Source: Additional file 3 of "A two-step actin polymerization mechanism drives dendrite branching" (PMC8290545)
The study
The authors film the PVD neuron, which has a highly branched dendritic arbor, in living C. elegans larvae, and compare wild-type worms with mutants of actin regulators to ask how dendrites grow and branch.

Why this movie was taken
It shows an example dendrite branch in an unc-115 null mutant, lacking an actin-binding LIM protein (abLIM); matching movies were taken of wild type and another mutant. The worm is at the third larval stage (L3), anaesthetised with levamisole. PVD carries a myristoylated GFP marker (shown in grey) that reports dendrite shape; it does not report actin. Single panel. According to the methods, each frame is a maximum projection of a spinning-disk confocal stack (12 steps of 0.75 µm). Frames are 90 s apart; the printed clock (min:s) runs from 00:00 to 58:30. Yellow asterisks are marks added by the authors. Scale bar 5 µm.

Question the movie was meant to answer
Without UNC-115, how do the shape, width and length of the dendrite branches change over time?

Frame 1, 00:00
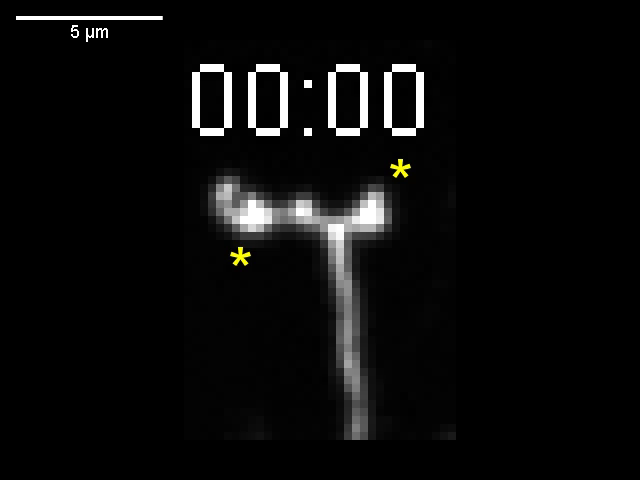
PVD is a mechanosensory and nociceptive neuron whose dendrites grow along the epidermis. In other work, its secondary branches grow out from a primary process, reach the border of the body-wall muscle and turn into T-shaped tertiary branches, which later bear quaternary branches sandwiched between epidermis and muscle [PMC5079751]. The DMA-1 receptor reads a SAX-7/MNR-1/LECT-2 guidance complex and, with HPO-30, recruits actin regulators that drive protrusion. UNC-115 binds actin filaments, acts downstream of the Rac CED-10 in axon pathfinding [PMC2987834], and in axonal growth cones sets how often filopodia start rather than how long they grow or last [PMC2762468]. Removing it therefore asks whether dendrite tips can still start thin, advancing protrusions.

Here the mutant dendrite has already grown a slender stalk and split into two opposed arms, probably a secondary branch giving rise to tertiary ones. Branching therefore does not strictly need UNC-115. The arms are unequal, roughly 4 µm and under 2 µm, and both carry a swelling about 1 µm across, at the places the authors marked. The longer arm continues past its swelling into a dimmer, bent tip and has a smaller bead nearer the junction. Because myristoylated GFP labels membrane, these bright spots report membrane piled up in bulges, or short protrusions too close together to resolve, rather than actin itself. One frame cannot tell whether the tips are growing, stalled or retracting.

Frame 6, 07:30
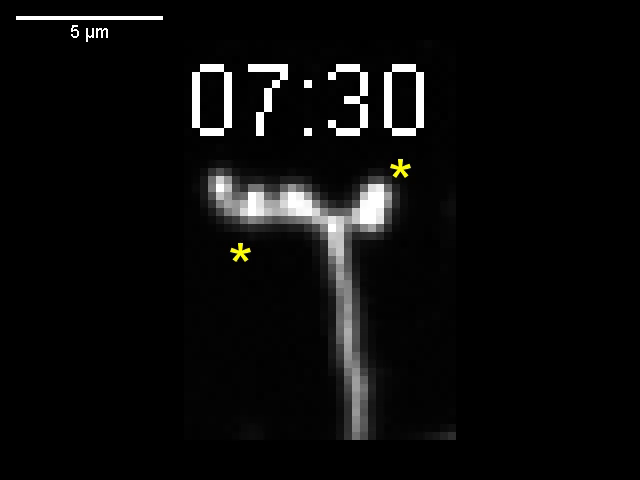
The mutant arms are remodelling more than they are lengthening. Over 7.5 min, neither tip advances by more than about one pixel (0.3 µm), close to the limit of what can be measured here, while membrane along the longer arm is redistributed. The small bead near the junction enlarges and brightens from 03:00 onward, bulging away from the stalk, as the marked outer swelling shrinks. The arm therefore becomes more evenly thick between them. The short arm's swelling also becomes fuller and slightly elongated away from the stalk.

These opposite changes within one arm argue against simple focus or brightness drift. Membrane may have shifted inward along the arm, or one short protrusion may be collapsing while another starts; the frames cannot separate these. Either way, the dendrite still changes shape within minutes without UNC-115. Probably the actin network can still push the membrane outward but is poorly organised into a narrow, persistent tip; testing that needs the wild-type movie and an actin marker.

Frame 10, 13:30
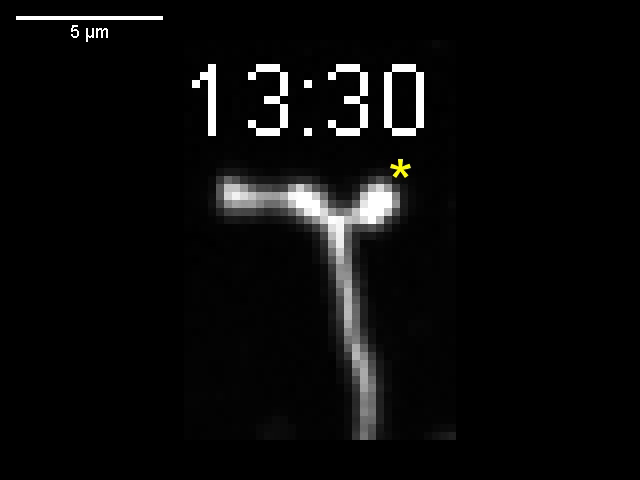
Without extending, the longer arm is reshaping from a beaded process with a hooked tip into a straighter one. The hook folds back into line by 10:30–12:00, and the marked swelling merges with the tip by 12:00, then dims. By 13:30 the stretch between tip and inner bulge is thinner and fainter, while that bulge stays bright but slims toward the junction. The arm remains about 4 µm long.

The hook was probably a short side-directed protrusion or a misdirected tip that lost its actin support; straightening under tension is another possibility. The swelling therefore behaves like a transient outgrowth or local membrane bulge rather than a fixed varicosity, and its outward merger gives little support to the earlier idea of simple inward flow. The short arm keeps its blunt, broad swelling, with no clear extension beyond the small shift of the whole dendrite. So far, the UNC-115-deficient branch changes its outline without turning bulges into sustained growth.

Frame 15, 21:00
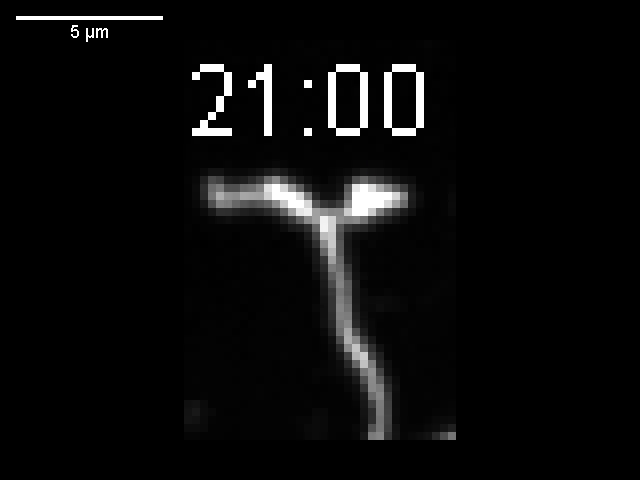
The short arm of the UNC-115-deficient dendrite now turns its blunt swelling into a modest outgrowth. From 16:30 the swelling swings from oblique into line with the arm axis and elongates, mostly by 19:30. By 21:00 it has a broad base and tapered end, reaching roughly 0.6 µm farther from the junction. The junction itself shifts the opposite way as the stalk bends, probably from slight body movement, so tip advance through the tissue is smaller and some of the gain could be stretching.

This qualifies my earlier view that bulges do not become growth: membrane can still be pushed out without UNC-115, probably by remaining actin assembly, although the new process stays thick.

The longer arm gains no clear length. Its distal swelling fades, while the inner bulge spreads outward into a longer bright segment. Local membrane redistribution or collapse of the distal protrusion could explain this, and opposite behaviour in the two arms suggests local control within one neuron.

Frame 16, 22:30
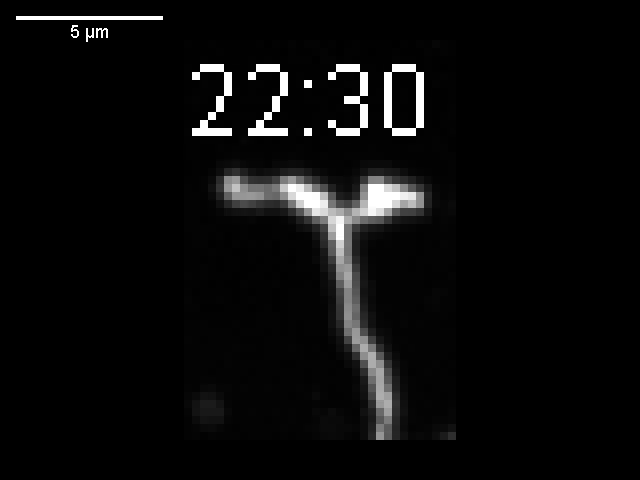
The UNC-115-deficient dendrite keeps its new shape over these 90 s, while the whole visible branch shifts by roughly 0.3–0.5 µm toward the short-arm side. Both tips, the junction and the lower stalk move the same way, so this is most likely slight movement of the worm rather than growth of one arm and retraction of the other.

The shift carries the junction back toward the short arm, yet that arm retains its tapered end and length, with any further gain at or below one pixel. If stretching had produced the recent elongation, the arm should have shortened as the junction returned, so this favours real outgrowth, though a single step cannot prove it. The outgrowth remains broad-based, as if membrane is still pushed forward without being narrowed into a slender tip.

The longer arm's inner bulge persists, and its dim end shows a slightly brighter, sideways-turned tip. That could be a new small protrusion, but it is close to frame-to-frame variation.

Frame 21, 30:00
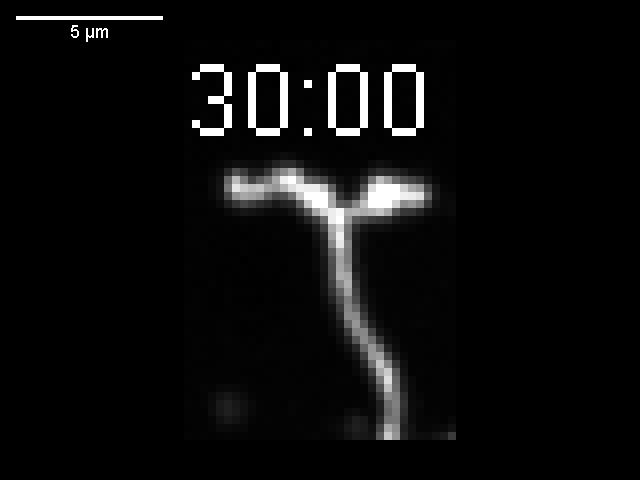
The UNC-115-deficient dendrite keeps producing small lateral bulges without lengthening either arm. On the longer arm, the outer end of the inner bulge lifts away from the stalk by about one pixel (0.3 µm) between 27:00 and 30:00, giving the arm a kinked outline. The junction makes a similar small shift but the arm tip does not, so this is probably a weak local protrusion, although tissue movement could contribute.

The sideways-turned tip now looks more real than I allowed at 22:30, because it persists. It is brightest and most compact near 25:30, then dimmer and broader, yet never extends. Remaining actin assembly may deform the membrane there without sustaining advance.

The short arm holds its thick base and tapered end, with any gain near one pixel; its earlier outgrowth has therefore been retained but has slowed or stalled. The lower stalk brightens strongly only at 28:30, possibly a passing membrane cargo or transient bulge, but it cannot be followed.

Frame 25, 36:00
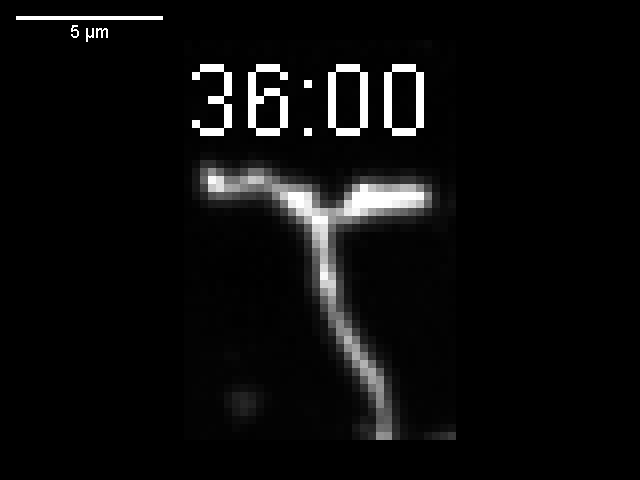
The UNC-115-deficient short arm lengthens again, but without a clear advance of its tip through the tissue. Between 30:00 and 36:00 the junction drifts about 0.6 µm away from that arm while the short-arm tip stays nearly in place, so the arm goes from roughly 3.2 to 3.8 µm. Stretching by tissue movement could lengthen it without adding membrane, but the arm does not thin: its tapered end fills in, membrane signal spreads along it toward the junction, and its total signal rises by about a quarter while the stalk's brightness is unchanged. That favours membrane added to, or redistributed into, a broad, blunt process over pure stretching.

The longer arm gains only 0.2–0.3 µm and gets no brighter overall. Its single inner bulge now separates into a part that stays near the junction and a fainter part that shifts about 0.5 µm outward. The sideways tip swells into a compact bright spot at 33:00, shrinks at 34:30 as the outer part of the bulge brightens, and is bright and compact again at 36:00. Membrane in this arm therefore piles up repeatedly at the tip and at the bulge, probably through remaining actin activity, without starting a narrow protrusion.

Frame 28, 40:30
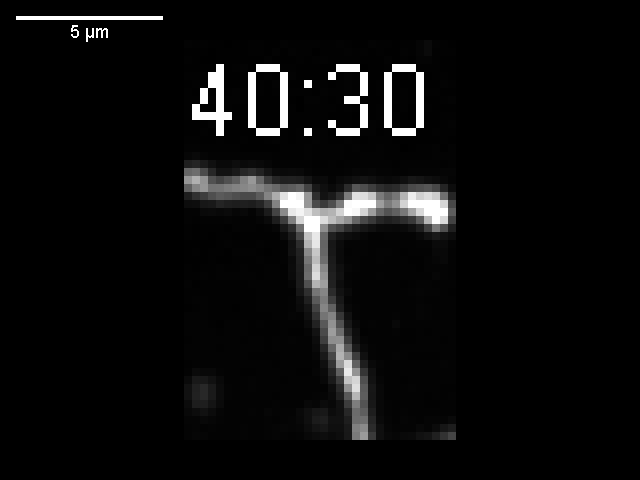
The short arm of the UNC-115-deficient dendrite is now extending clearly, the strongest advance so far. Its tip moves about 0.6 µm outward while the junction shifts about 0.3 µm the opposite way, so the arm goes from about 3.8 to 4.7 µm. The lower stalk moves with the junction, and farther, so tissue deformation probably contributes, but simple drift cannot carry the tip against it. The longer arm, in the neighbouring tissue, gains only 0.2–0.3 µm by 39:00, so strain shared by both arms would explain little of the short arm's gain.

As the tip advances, the uniformly thick arm separates into two bulges. A dimmer stretch appears between them by 37:30 and deepens by 40:30; the inner bulge stays near the junction and the outer one travels with the tip. The arm's total membrane signal rises by 37:30 and then levels off while the arm goes on lengthening, so the later extension probably spreads membrane already there, pushed out at the end faster than the shaft is filled, although stretching would thin the shaft similarly. By 40:30 the outer bulge bends toward the stalk side, still broad, so residual actin assembly seems able to drive growth without a slender tip.

The longer arm's tip dims and reaches the image edge by 40:30, so its length can no longer be judged.

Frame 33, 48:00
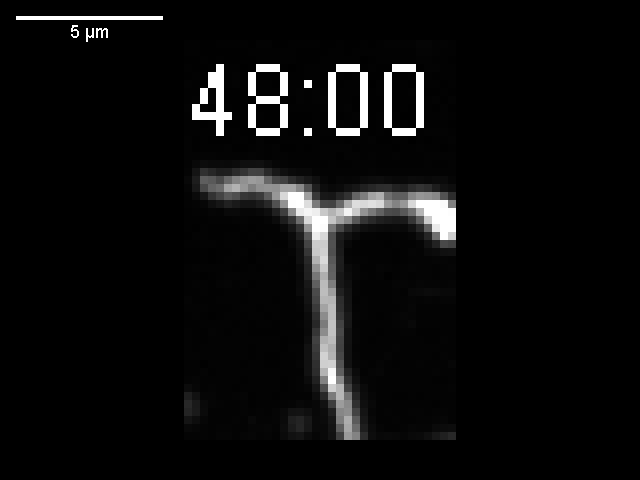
The short arm of the UNC-115-deficient dendrite is now turning and reshaping its end rather than visibly lengthening. Its outer bulge bends farther toward the stalk side by about 0.3–0.5 µm, mostly by 43:30, then holds. It remains thick and bright; the image edge cuts it off, so any further extension cannot be judged, but the membrane signal still in view no longer rises. Meanwhile the inner bulge dims and spreads along the shaft, most clearly by 48:00, leaving a bulbous end on a process about as thin as the stalk (0.6–0.7 µm, close to the blur of the image). Probably membrane is redistributed as residual actin assembly holds the end out broadly; the neck shows that this branch can still thin locally.

The longer arm's tip carries a compact bright spot at 45:00, at the image edge. By 46:30 the tip is back in view and the spot fades, and by 48:00 the arm is about 0.3–0.4 µm shorter than at 45:00. The junction moves much less, so this is probably a small retraction, although dimming of the end exaggerates it.

The lower stalk swings back and forth with the faint spots nearby, then straightens as the junction shifts oppositely. This is tissue movement, supporting my caution about stretching.

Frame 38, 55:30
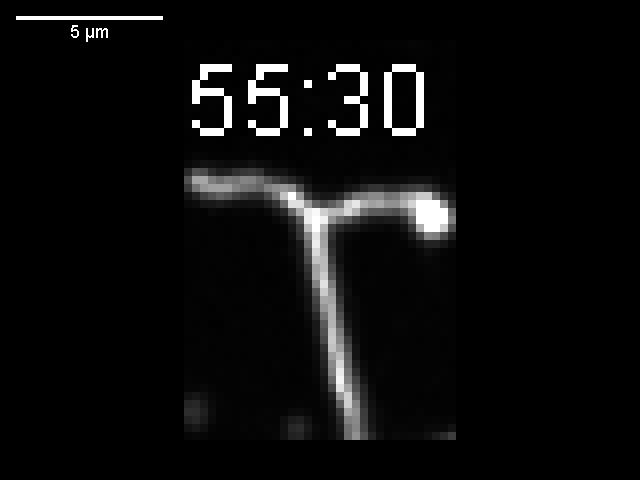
The short arm of the UNC-115-deficient dendrite gathers membrane into a bulbous end instead of advancing. Its oblique outer bulge is compact at 49:30, reaches to the image edge again until 52:30, and is a bright, round bulb about 1.3 µm across by 54:00, staying so at 55:30, while the inner bulge shrinks and the shaft dims. The arm's total signal hardly changes over this time, so membrane has probably moved outward along the arm, or the end has rounded up as its protrusion lost directed actin support; a change in the arm's depth could also alter the brightness.

Now that the end is back in view, the arm measures about 4.7 µm in a straight line, as at 40:30, so it has bent and reshaped without net lengthening. The outer border of the bulb comes in by at most 0.3 µm as it rounds while the junction hardly moves, so any retraction is slight.

The longer arm keeps its length until 54:00 as its outer half dims, then its tip moves outward roughly 0.3–0.5 µm, brightens and turns away from the stalk while the junction stays put. That suggests a brief protrusion, but the image edge limits this, and one frame cannot show persistence.

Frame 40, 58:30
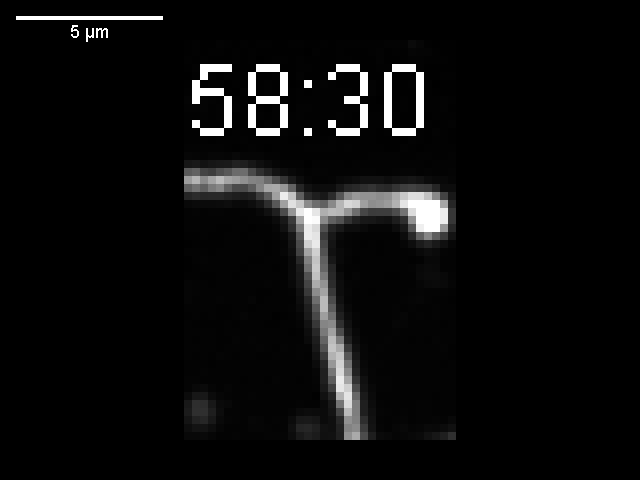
The short arm of the UNC-115-deficient dendrite ends the movie holding its bulbous end without further growth. The bulb stays about 1.3 µm across and bent toward the stalk, while the arm still spans roughly 4.7 µm on a shaft as thin as the stalk. By 58:30 the junction and bulb have both shifted about 0.2–0.3 µm toward the longer arm, so the dendrite has probably moved rather than the tip retracted.

The longer arm keeps the length it gained at 55:30: at 57:00 it still reaches about 4.3 µm, and at 58:30 it runs evenly to the image edge, at least 4.2 µm from the junction. Its turned end smooths out, so the protrusion extended the arm slightly but left no side branch; further extension beyond the edge cannot be judged.

Over the hour, the short arm more than doubled in length, perhaps partly with help from tissue movement. Without UNC-115, residual actin assembly can probably still drive outgrowth, but here it was intermittent and broad-tipped, and neither arm sent out a thin side branch. In the matching wild-type movie, swellings of similar size also form, but one gives rise to a thin side branch that is about 5 µm long by 58:30. What this mutant branch lacks is thus less the ability to swell or lengthen than the step from swelling to slender process, with the caution that each movie shows a single branch.

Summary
PVD shapes its dendrites by pushing membrane outward, a process other work links to DMA-1/HPO-30 recruitment of actin regulators. Here, without UNC-115, an already forked branch keeps remodelling for an hour, but its two arms behave differently. The longer arm begins beaded and hooked (00:00), straightens by about 12:00, makes transient bulges and tip spots (27:00–45:00) and ends smoother and dimmer. Its length only fluctuates, by up to about half a micrometre around 4 µm, while measurable; its tip reaches the image edge at 58:30.

The short arm begins as a swelling under 2 µm long and elongates in steps: as a tapered outgrowth by 21:00, to about 3.8 µm by 36:00, and to about 4.7 µm by 40:30, its clearest advance. Its membrane signal more than doubles by 37:30, then levels off. The end bends toward the stalk, and by 54:00 membrane gathers in a bulb about 1.3 µm across behind which the shaft is as thin as the stalk. Tissue movement may contribute to the measured length. Residual actin assembly probably drives the outgrowth, but actin was not imaged.

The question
In this mutant branch, shape changes within minutes, and length grows intermittently in one arm, from under 2 µm to about 4.7 µm, with little net change in the other (00:00, 21:00, 40:30, 58:30). Width is uneven: the growing arm is broad at 21:00–36:00, then has a bulbous end and a shaft of 0.6–0.7 µm (48:00–58:30), while the longer arm loses its swellings. Neither outgrowth nor local thinning therefore strictly needs UNC-115. Neither arm sends out a thin side branch. In the matching wild-type movie, swellings also form and stalks and thin branches are equally narrow (about 0.6 µm, near the blur limit), but a swelling near one tip starts a slender side branch near 30:00 that reaches about 5 µm by 58:30. The likely difference is thus the step from swelling to thin protrusion, in keeping with growth cones, where loss of UNC-115 makes filopodia start less often without shortening them [PMC2762468]. Each movie shows one branch, so this comparison is suggestive only, and the image edges clip both mutant arms at times.

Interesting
1. The arms share one junction yet diverge: the short one enlarges as the longer one loses its swellings and signal. They may compete for membrane or actin regulators, or simply be controlled locally. Divergence is clear; competition is a guess, and the short arm gains more signal than the longer arm loses, so transfer alone does not account for it. Laser-cutting one arm and tracking the other's growth and total membrane signal would test it.

2. The short arm's end turns toward the stalk (40:30–48:00) and rounds into a bulb once lengthening has stopped. It may have lost directed actin support or met poor guidance substrate. The sequence is fairly certain, the cause is not. Imaging an actin reporter with tagged SAX-7, over a longer period, would help separate these.

3. The short arm lengthens partly while the junction drifts the other way (30:00–40:30), so tissue strain might draw out an anchored tip. Against strain as the main cause, the longer arm gains only 0.2–0.5 µm by 39:00 while the short arm gains about 1.5 µm and brightens. Local strain remains possible. Tracking epidermal landmarks, or applying controlled stretch, would separate strain from growth.

